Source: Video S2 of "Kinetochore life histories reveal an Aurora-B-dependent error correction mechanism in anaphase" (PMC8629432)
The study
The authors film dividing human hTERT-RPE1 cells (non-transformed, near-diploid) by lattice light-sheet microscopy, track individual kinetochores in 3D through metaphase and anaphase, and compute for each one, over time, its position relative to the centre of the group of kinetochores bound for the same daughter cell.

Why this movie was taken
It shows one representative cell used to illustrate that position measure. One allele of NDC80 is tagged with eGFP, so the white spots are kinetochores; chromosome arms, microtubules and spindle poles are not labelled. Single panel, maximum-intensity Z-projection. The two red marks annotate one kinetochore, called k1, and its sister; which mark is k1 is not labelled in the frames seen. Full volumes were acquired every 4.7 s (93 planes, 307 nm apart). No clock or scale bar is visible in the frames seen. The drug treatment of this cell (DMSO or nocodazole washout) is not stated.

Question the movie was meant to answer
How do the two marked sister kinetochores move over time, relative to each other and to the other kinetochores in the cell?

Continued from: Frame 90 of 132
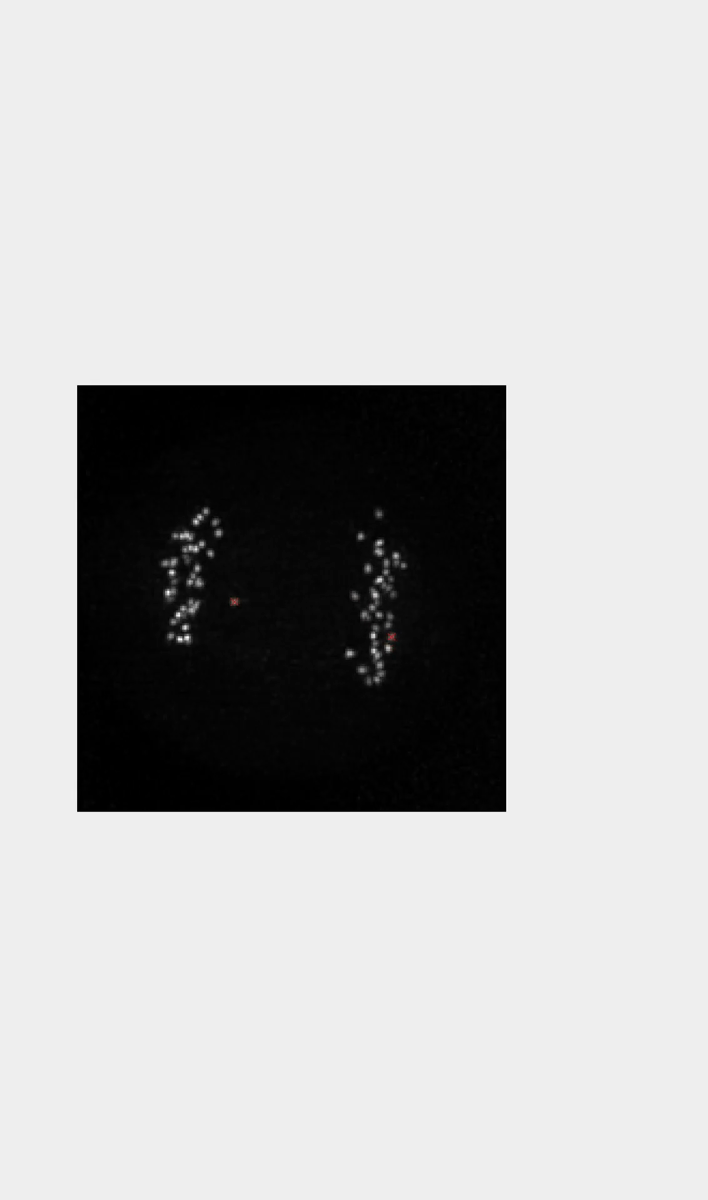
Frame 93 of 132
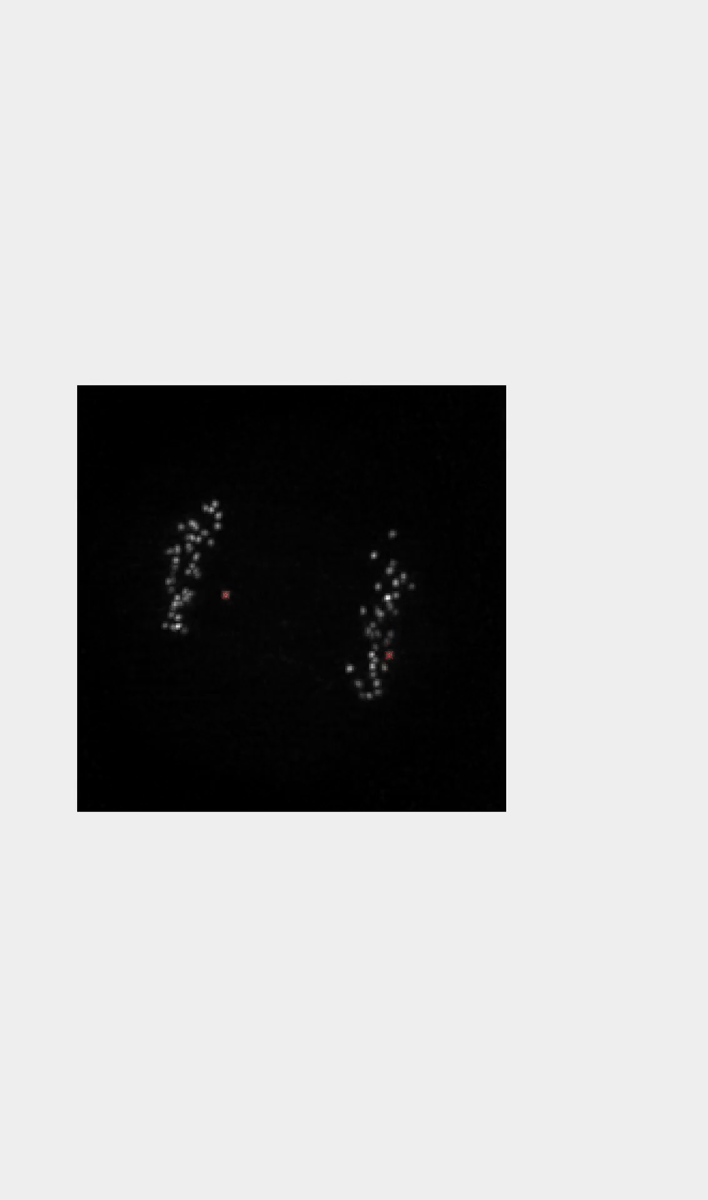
The spindle rotates while it continues to separate the chromosome sets. Between about 420 and 435 s, one daughter group moves one way along its plate and the other moves the opposite way. Both groups tilt in the same sense, as if the whole structure turns by about 8 degrees. Dynein at the cell cortex pulling on astral microtubules could produce this, but neither is labelled. The group centres move apart by about a twentieth, nearly the same pace as before, so the turn does not interrupt separation.

The lagging inner sister swings with the spindle and also gains on its group, closing perhaps a tenth of the remaining gap in about 14 s. That is at most slightly faster than its earlier catch-up, and rotation in projection makes the exact rate uncertain. Its faint Ndc80 tail fades from view during the interval. This fits weakening wrong-pole attachment, but also simple late arrival.

The outer sister still travels within its group. The unmarked trailing kinetochore follows that same group and slightly reduces its lag.

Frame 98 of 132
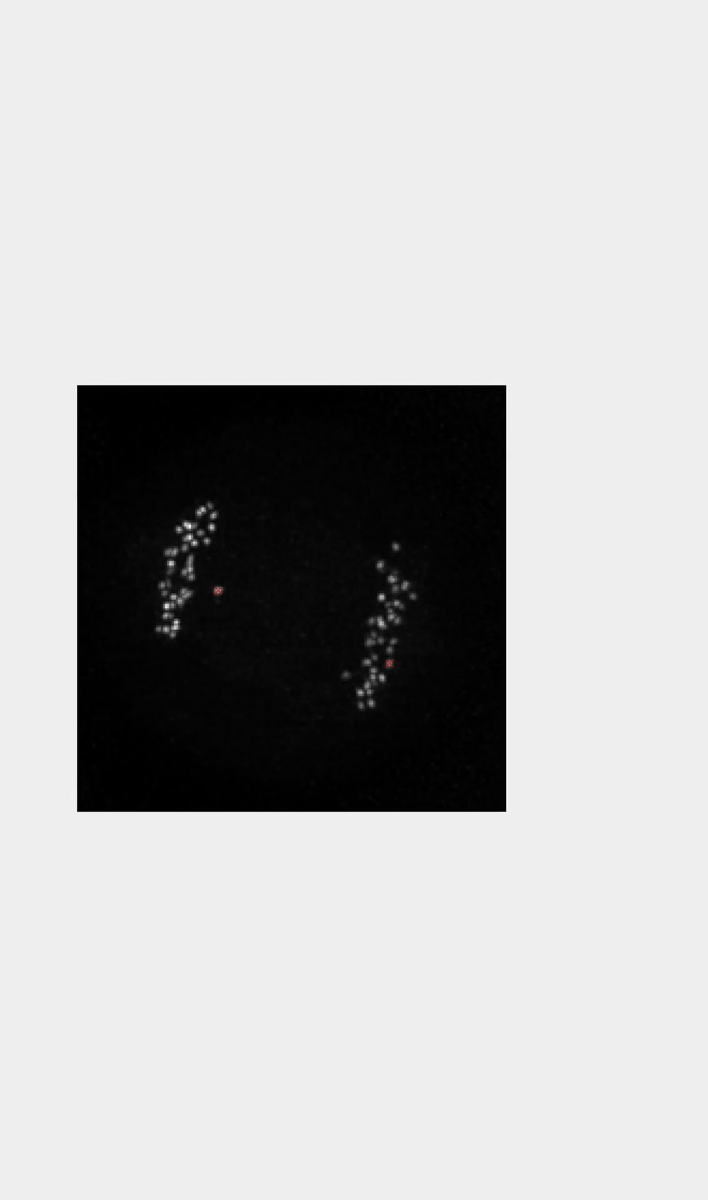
By about 455 s, poleward movement is nearly over and the chromosome sets separate by only a few percent more. The rotation continues at first, with the two groups still sliding in opposite directions along their plates. It then fades: the lagging kinetochore's group turns back late in the interval, while the other group comes nearly to rest. Changing cortical pull on the spindle poles is a plausible cause, but the poles are unlabelled.

The lagging inner sister follows its group through this reversal, so it is probably carried by the same half-spindle. It also moves slightly farther poleward than the group does, closing roughly a tenth of its remaining lag. That is slower recovery than in the previous interval, some of which may have been rotation in projection. It remains clearly isolated, so any residual wrong-pole pull is weak but cannot be excluded.

The outer sister keeps its place in the opposite group. The unmarked trailing kinetochore shifts with that group and still sits on its equatorial side.

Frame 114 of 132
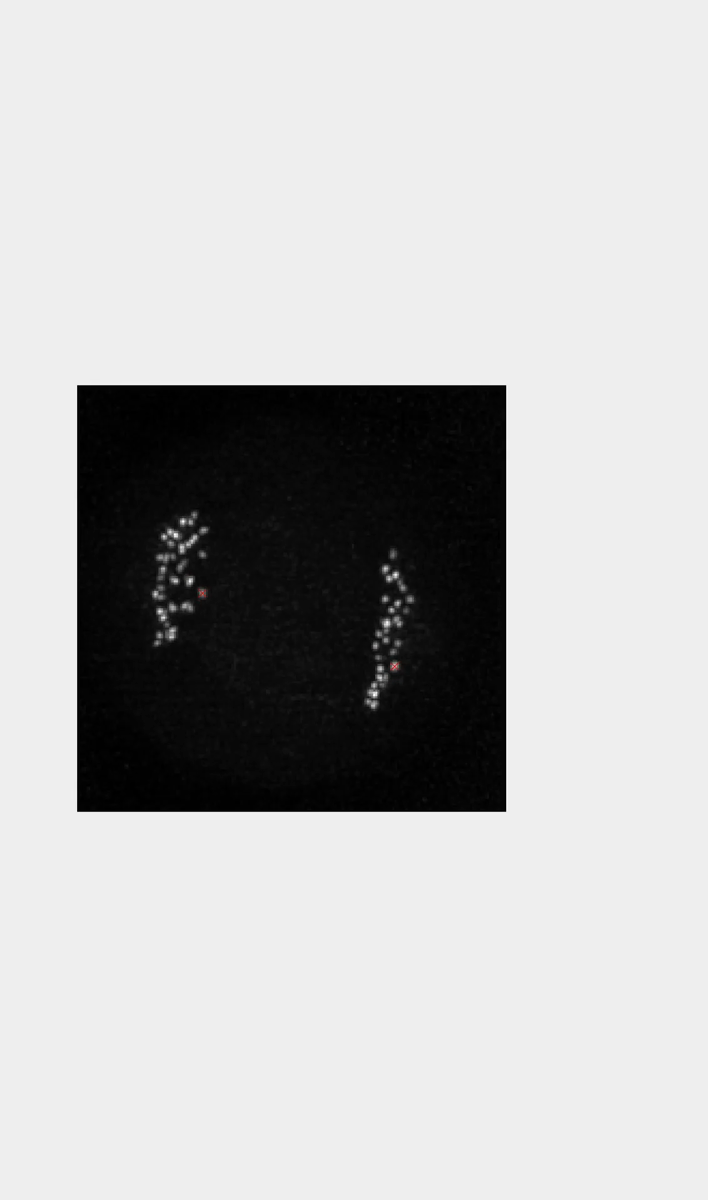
The lagging inner sister is slowly rejoining its group, although the chromosome sets have nearly finished moving apart: by about 530 s their centres are only about 6% farther apart. It barely gains at first, then moves steadily poleward until about 510 s, then holds its place. Its lag behind the group centre shrinks by about a fifth, and its distance to the nearest neighbours falls by nearly half. Correct-pole microtubules probably now dominate, so any merotelic attachment is being overcome. A correctly attached late starter would also catch up like this, and those neighbours sit slightly apart on the group's equatorial side, which makes the lagger look closer.

The outer sister stays on the poleward side of its group, so the pair's asymmetry comes mainly from one sister. The unmarked trailing kinetochore dims and disappears at about 500 s while still isolated, without first joining its group. It has therefore more likely left the imaged volume than caught up, and its fate is unknown. Both groups also become slightly more upright, suggesting that the spindle has partly turned back.

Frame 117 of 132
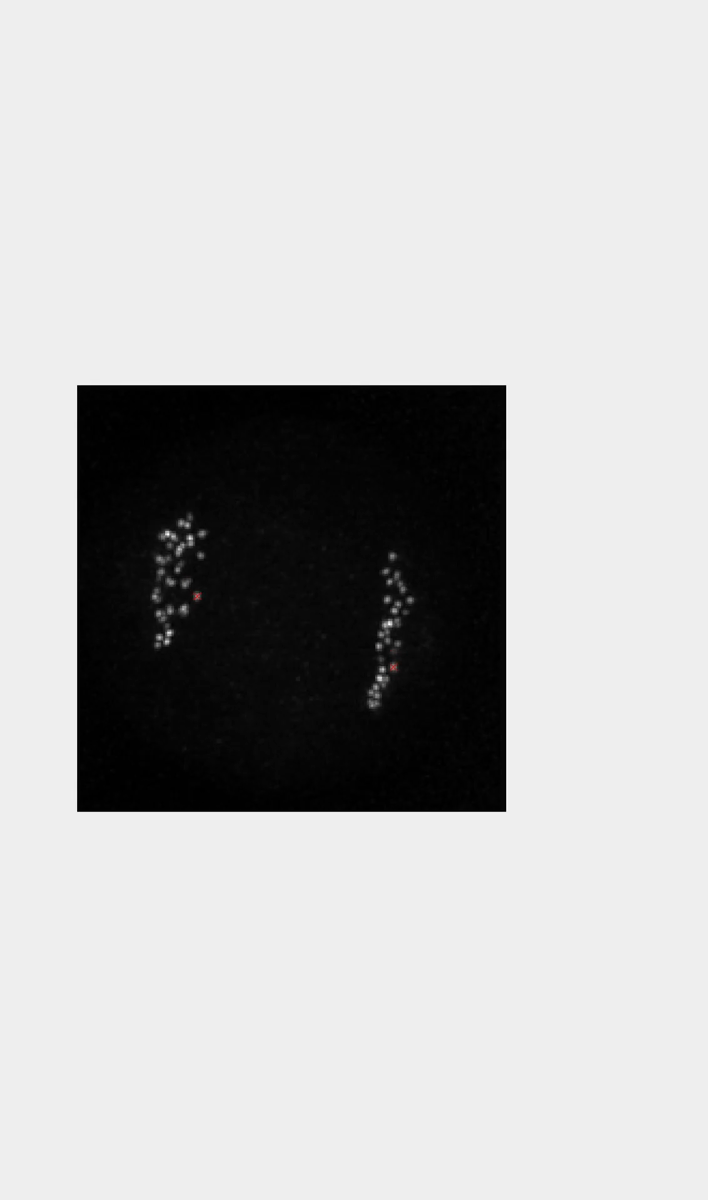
The lagging inner sister takes one more step toward its group, while the chromosome sets barely separate over these 14 s, to about 545 s. It holds its lag for most of the interval, then moves poleward at the end, cutting its remaining distance behind the group centre by roughly a tenth. Measured along the tilted spindle axis, it is still the most equatorial kinetochore of its group and sits slightly apart from its immediate neighbours.

Because the group barely moves, this gain is probably the kinetochore's own poleward motion, driven by shortening of its correct-pole microtubules. Any surviving wrong-pole attachment must be too weak to hold it back. The recovery still cannot distinguish corrected merotely from late arrival, and one late step in projection is a small basis for a rate.

The outer sister keeps its place on the poleward side of its group, so the pair's remaining asymmetry is shrinking mainly from the lagging side.

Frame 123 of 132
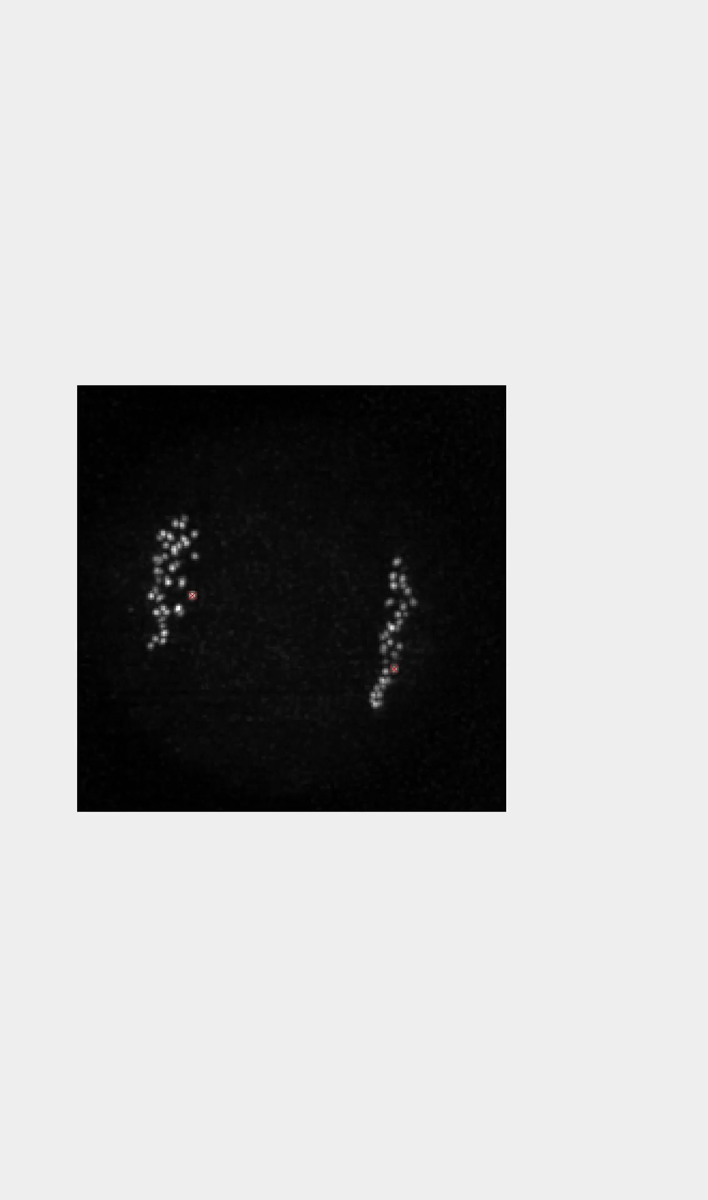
The lagging inner sister stops catching up and is carried with its group, which makes a small further move poleward. Through about 560 s the group and the lagger hold nearly still. Over the last 10 s or so, the group shifts poleward together, and the lagger follows by about the same amount. Its lag is therefore about unchanged, and it stays slightly apart from its neighbours on the group's equatorial side. Shared movement suggests a pole or half-spindle shift, perhaps late spindle elongation, rather than its own microtubules shortening.

The opposite group also moves outward slightly, so the centres separate by a few more percent. The outer sister moves little and no longer leads its nearest neighbours as clearly.

The pause need not mean renewed wrong-pole pull, since nothing draws the lagger back toward the equator. But along the tilted spindle axis it remains the most equatorial member of its group, a little beyond the next one, so its recovery is incomplete.

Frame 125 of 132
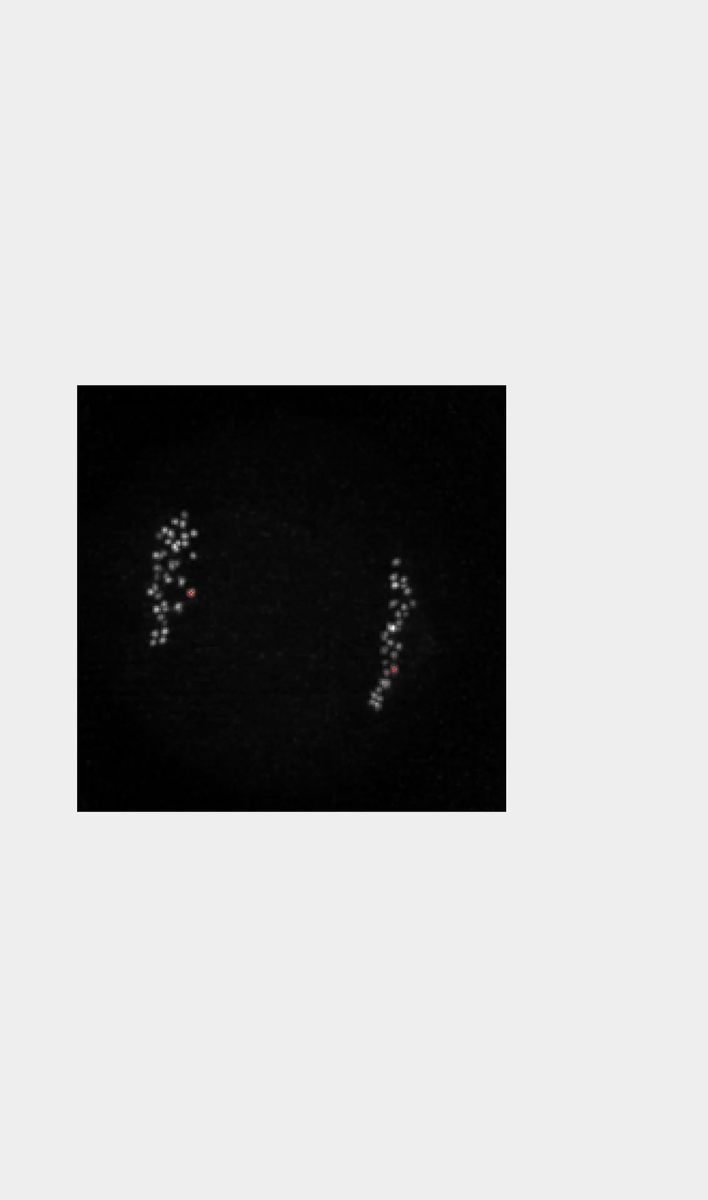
Poleward movement has all but stopped by about 580 s, and the spindle now holds the two chromosome sets nearly stationary. The distance between their centres barely changes over these 9 s, so the recent small outward shift did not continue as a sustained push.

The lagging inner sister stays with its group, sharing a very slight movement along the plate and keeping its lag almost unchanged. Its kinetochore microtubules are probably no longer shortening appreciably, and nothing pulls it back toward the equator. The outer sister also holds its place.

The lagger still stands out slightly. Two kinetochores at one end of the plate look level with it, but only because the plate leans that way; along the spindle axis they lie farther poleward. The Ndc80-eGFP signal looks a little weaker in both groups, but the background dims too, so this does not show NDC80 leaving kinetochores.

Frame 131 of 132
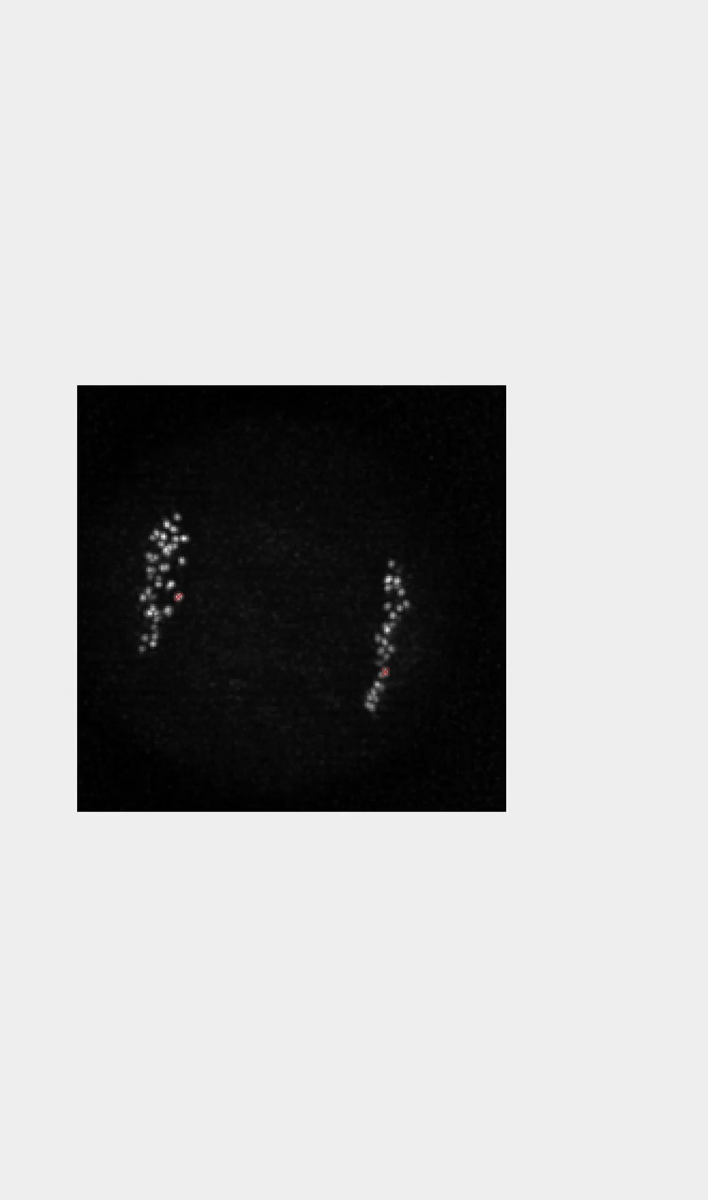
The spindle makes only a small further separation, of about one percent by roughly 610 s. Most of the movement is a shared drift: both daughter groups shift toward the lagging sister's pole, the direction in which the metaphase plate drifted, so the whole spindle or cell is probably moving. The lagging sister's group shifts slightly farther than the other, perhaps because of residual spindle elongation.

The lagging inner sister travels with its group and resumes a slow gain, closing perhaps a seventh of its small remaining lag. Its correct-pole microtubules are probably still shortening a little. It still lies slightly to the equatorial side of its immediate neighbours, but no wrong-pole pull draws it back. The outer sister remains embedded in its group, having lost a little of its poleward lead.

Near the end of the movie, then, the pair has segregated to opposite sets, and the delay is largely erased. Either corrected merotely or late release remains possible. Ndc80 signal fluctuates without continuing to fall, so the slight dimming noted earlier was not a trend.

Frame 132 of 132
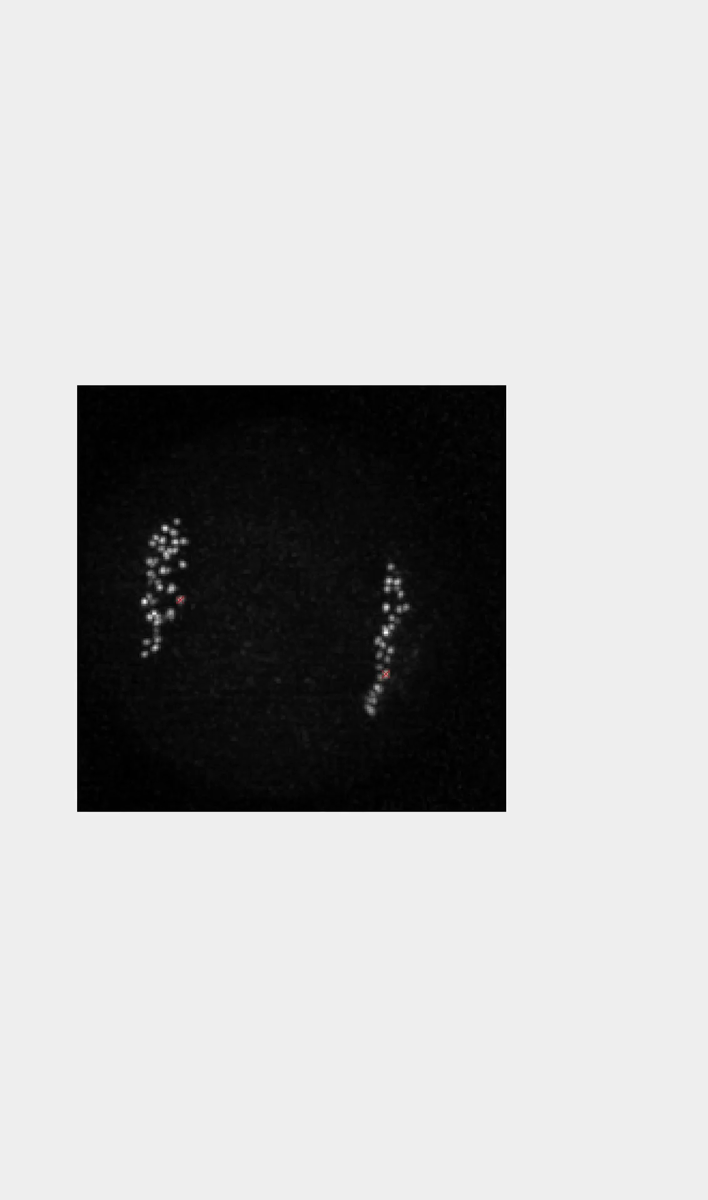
The spindle holds both chromosome sets apart with no further poleward movement in this last 4.7 s step, to about 615 s. Both daughter groups shift slightly the same way along their plates, which suggests the whole spindle or cell is moving. The drift toward the lagging sister's pole does not continue, and the distance between the groups barely changes.

The lagging inner sister moves with its group and gains nothing, remaining just equatorial of its immediate neighbours. The outer sister stays within the opposite group.

Over the whole movie, the sisters move as a close pair through metaphase, then separate asymmetrically: the outer keeps close to its group, while the inner starts late, lags alone and largely catches up. Its correct-pole microtubules evidently prevailed, which fits merotelic attachment being overcome. Without labelled microtubules, late release remains possible, and a small residual offset persists when filming ends.

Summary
Sister kinetochores bind microtubules from opposite poles while cohesin joins them. Once separase cuts cohesin, shortening kinetochore microtubules and spindle elongation part them; here only Ndc80-eGFP is seen, so these causes are inferred. Until about 265 s the kinetochores formed one metaphase plate. An unmarked outlier oscillated with a period of about 80 s, close to the 84 s measured in RPE1 cells [PMC12935310]. The marked pair stayed close together and off-centre, with swings growing to about one sister spacing. From 265–280 s the plate split, starting near one end, and by 305 s the gap ran along it. The marked sisters both moved slowly at first, then parted quickly by 335 s. The outer sister travelled with its group; the inner crossed toward the far group and lagged alone behind it. The lagger began gaining at about 360 s, while the groups were still separating fast. The spindle turned at about 420–440 s, and separation slowed after about 435 s. By 545 s the lag behind the group centre had fallen to somewhat under half its maximum. From then to 615 s it mostly moved with its group, gaining a little more and leaving a small offset.

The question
The movie answers this clearly for the projected motion, only partly for its cause. The sisters move as a close pair through metaphase, oscillating off-centre toward one face (frames 1–52). At anaphase onset they part at about half the rate of the groups (frames 61–66), then at least as fast as the groups (72–80). The outer sister then keeps pace with its group; the inner lags far behind the other (80–90) and gains on it (90–117), finishing just equatorial of its neighbours (132). So one sister accounts for most of the asymmetry, and both end in opposite groups. Merotelic attachment fits the long lag and the trailing Ndc80 signal, but the slow start of both sisters suggests late release or a brief residual link as well. The lagging sister may be k1, but the frames do not say so.

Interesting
1. The pair oscillated about an off-centre position throughout metaphase, and the sister bound for the far pole lagged. Unequal attachment may reveal future laggards before anaphase. The position is clear; the link is a guess from one pair. Test whether metaphase offset and oscillation amplitude predict lagging across many tracked cells, with microtubules labelled.

2. Faint Ndc80 signal trailed from the lagger toward the opposite group from about 325 s, faded by about 390 s, showed weakly again near 410–425 s, then was gone. An unmarked trailing kinetochore showed no such tail. It could be a merotelic kinetochore stretched between poles, then released. Confidence is moderate for the tail and low for its cause, because the mark hides the spot. Test with unannotated 3D volumes, then cut the suspected wrong-pole fibre by laser and see whether the lagger speeds up.

3. The groups slid in opposite directions along their plates at about 420–440 s, so the spindle probably turned by about 10 degrees. Confidence is good for the motion, low for the mechanism. Cortical dynein could cause it, since recruiting NuMA to the cortex is enough to pull spindles in human cells [PMC6037482]; label poles and cortex, and acutely deplete NuMA from the cortex after anaphase onset.

